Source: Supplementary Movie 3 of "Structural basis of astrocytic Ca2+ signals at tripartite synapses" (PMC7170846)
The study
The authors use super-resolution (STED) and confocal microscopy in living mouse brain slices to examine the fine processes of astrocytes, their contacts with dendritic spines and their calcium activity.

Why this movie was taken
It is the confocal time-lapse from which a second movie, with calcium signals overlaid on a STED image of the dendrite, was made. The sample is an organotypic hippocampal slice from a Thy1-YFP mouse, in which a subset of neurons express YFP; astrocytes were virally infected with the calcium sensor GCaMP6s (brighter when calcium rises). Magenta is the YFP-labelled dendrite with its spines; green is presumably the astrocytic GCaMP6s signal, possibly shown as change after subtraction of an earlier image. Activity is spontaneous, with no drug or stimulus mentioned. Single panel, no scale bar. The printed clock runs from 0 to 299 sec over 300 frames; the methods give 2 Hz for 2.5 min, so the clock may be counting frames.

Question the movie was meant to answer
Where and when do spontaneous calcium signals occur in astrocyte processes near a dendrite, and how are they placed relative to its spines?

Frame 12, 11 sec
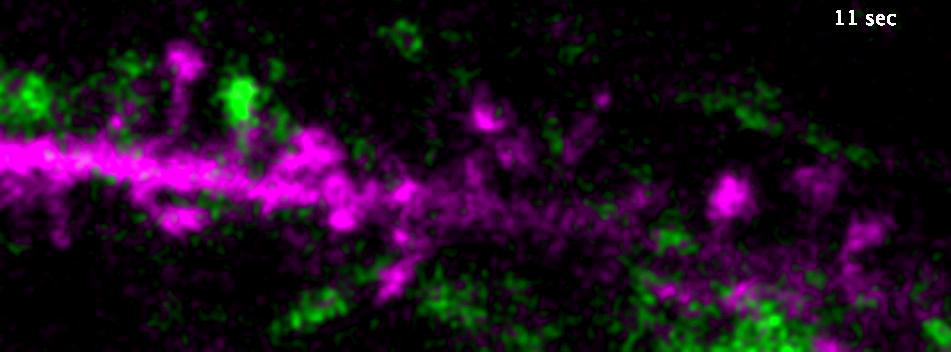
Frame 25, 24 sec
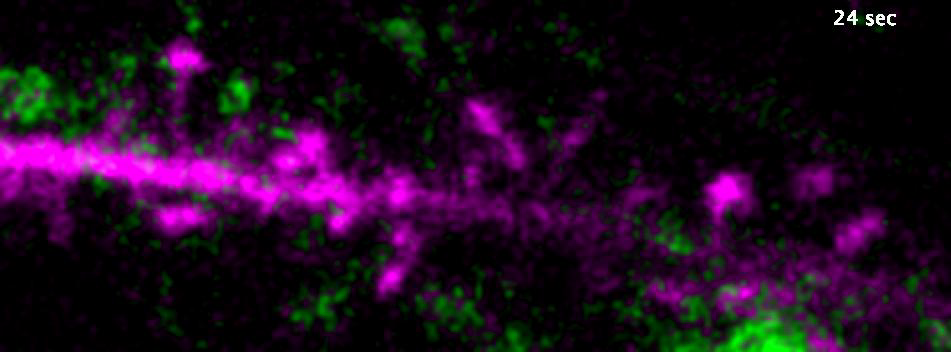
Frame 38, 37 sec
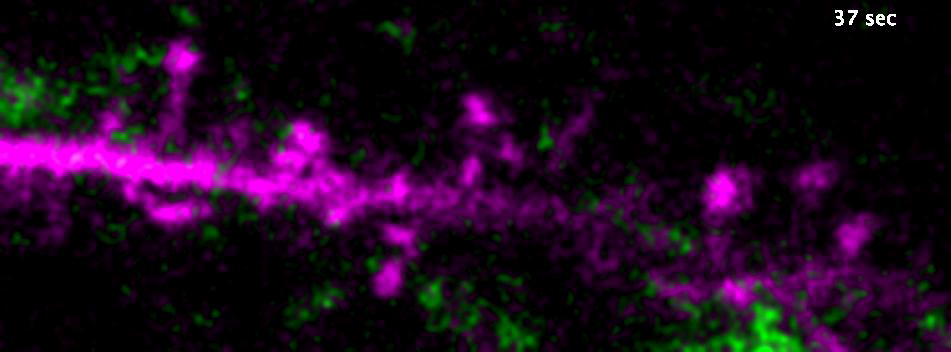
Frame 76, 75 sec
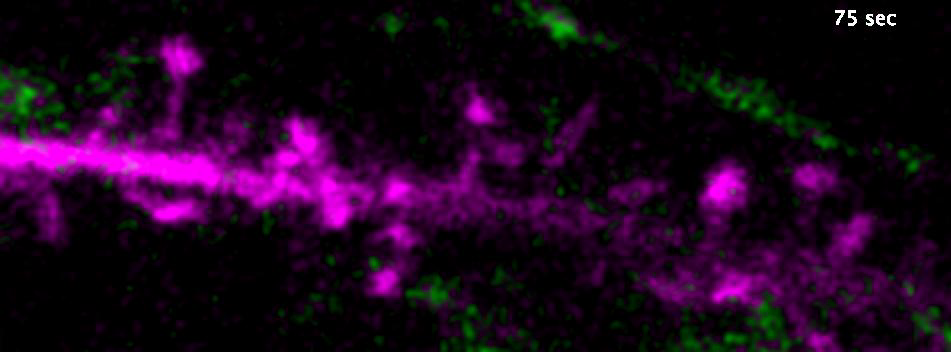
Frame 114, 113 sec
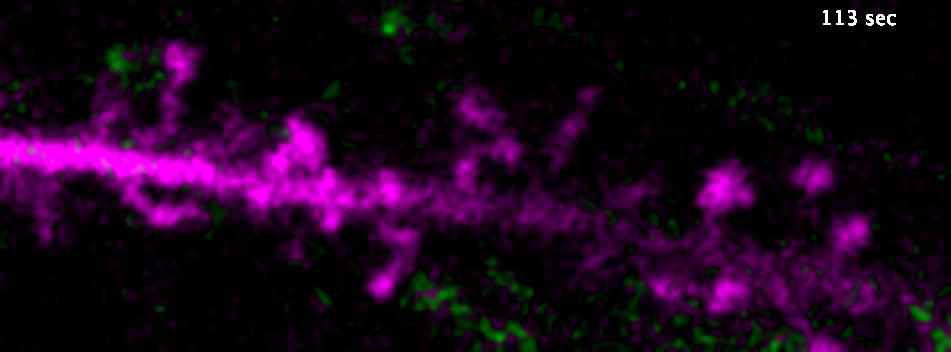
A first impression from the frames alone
Node and satellites show a repeated but apparently one-way, amplitude-dependent coupling. Seen: in the firings at about 11 and 238 sec the compact node rises first, and the same two satellites, toward the shaft and beside the spine cluster, follow. At about 130 sec a site against the cluster fires while the node stays nearly dark. At 278 sec the smaller node event shows no comparable satellite rise. Inference: only strong node events may cross the thin connections, and the cluster site may not drive the node back. That would make the node-shaft connection a gate set by geometry or local release threshold, not a passive pipe. The note's cluster site at 130 sec and the satellite may not be exactly the same compartment, and there are only three node events.

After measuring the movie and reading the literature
One astrocyte node, sometimes spreading, sometimes confined calcium
A tiny swelling on an astrocyte beside a dendrite fired three large calcium events, two joined by neighbouring spots and one that stayed put, which is too few to show a size-dependent gate, and one clear neighbour event came with a small rise in the swelling, against a strictly one-way link.

First, what could not be shown: a gate. That needs transfer measured against node strength over many events, and stimulation at each site; here one node fired three large events and no independent movie exists. A test of two-way linkage over all eight cluster-site peaks was also not significant (2 of 8, p=0.22).

Astrocyte fine processes carry small swellings, or nodes, beside spines. The first reader proposed that one node drives two neighbours only when firing strongly, and that they cannot drive it back.

Part of this is right. In 2 of 3 large events (frames 12 and 238) the node jumps and the shaft-side and cluster sites reach half-rise 0.5-1 s later. In the third (279) both stay flat. Proportional transfer predicted about 17 and 16 units; 1.6±5.1 and -0.3±3.7 were seen, over nine region choices. The paper's own trace of the cluster site is also flat then.

Part is wrong. At frame 131, when the cluster site was said to fire alone, the node makes its highest value of 132 quiet-period frames in the same frame, and the published traces show both blips. This is one clear counter-example to a strictly one-way link, with a weaker one at 191; it may involve an adjacent compartment or axial overlap. The cluster also brightens slightly before the node's second firing. Around frames 55-64 node, neck, shaft and cluster rise together by similar small amounts (13-19 units), so strong node firing is not required for co-activity.

Evidence for a gate should not be hidden: Supplementary Fig 5f shows a smaller rise in one node that mostly stays put, then a larger one that reaches its neighbours. But elsewhere in this field two sets of adjacent spots kept steady ratios between events.

The STED slices show the node tapering toward the dendrite-side mesh, with no clear direct bridge to the cluster node. Spread, chance recruitment and a shared input remain open; cause is untested.

The ordinary reading is best supported: neighbouring nodes that sometimes fire together and sometimes alone, about 60%; a size- or duration-dependent gate, 30%. The source paper reports confined and spreading events and shaft-width dependence across many nodes and plots this very pair as ROIs 2 and 3 of Fig 8c. What is left is a small remark: the same node gave both kinds of event. Models of stochastic release and cell-scale thresholds offer ready frames for it.

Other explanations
1. Amplitude- or duration-dependent gate (first reader), 30%. For: E3 transfers far less than proportionally; Supplementary Fig 5f resembles it at 8 Hz. Against: 2 spreading against 1 confined event; E2 was longer as well as larger; satellites rise with a weak node at 55-64. The test needed, transfer ratio against amplitude over many events of one pair, cannot be run with 3 events.

2. Strictly one-way link, 5%. For: 6 of 8 cluster peaks have no node response above the quiet 95% level, but most of these are tiny (12-22 units). Against: frame 131, weakly 191; cluster pre-rise before E2. A weaker directional bias is not excluded.

3. Artefact (blur, display floor, drift), 5%. E3, a bright node with silent cluster, excludes lateral blur between them; sites are 0.5-1.1 µm apart (scale bars of Movie 2 and Fig 8b disagree) against about 200 nm resolution. Axial overlap (about 600 nm) could add to the node rise at 131.

Mechanism, separate from these: external co-drive instead of flow along the process, about 30%. For: same-frame rise at 131, no clear bridge; the paper allows it. Against: 0.5-1 s order and filled neck in E1.

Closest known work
Nearest: PMC7170846 (source, opened). Same recording and traces; node-initiated spread depending on shaft width; confined and spreading events. Left as new: only a comment that the same node gave 2 joined and 1 confined event, with non-proportional transfer; even that resembles its Supplementary Fig 5f.

PMC10013067 (opened in passages): node-shaft model; shaft width changes node signals. No direction or amplitude test seen.

PMC6726244 (opened in passages): stochastic blips and puffs in fine processes; explains variable event size, not direction.

PMC11649242 (opened in passages): threshold (about 23% of the arborization active) for whole-cell surge; same idea at cell scale.

PMC11089000 (search abstract only): conditional propagation from distal processes to soma.

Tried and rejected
Drift, frame jumps, repeated frames, display floor and lateral blur were checked and do not explain the events. Coincidence of node responses with all 8 cluster peaks was not significant (p=0.22), so a general two-way link was dropped in favour of one counter-example. Difference correlation peaks at zero lag in the quiet period (0.49) but was not used as evidence, since the 131 event probably dominates it. Search for the same switch at other spots in the field found none in 2 sets. One automatic peak script failed and was redone.

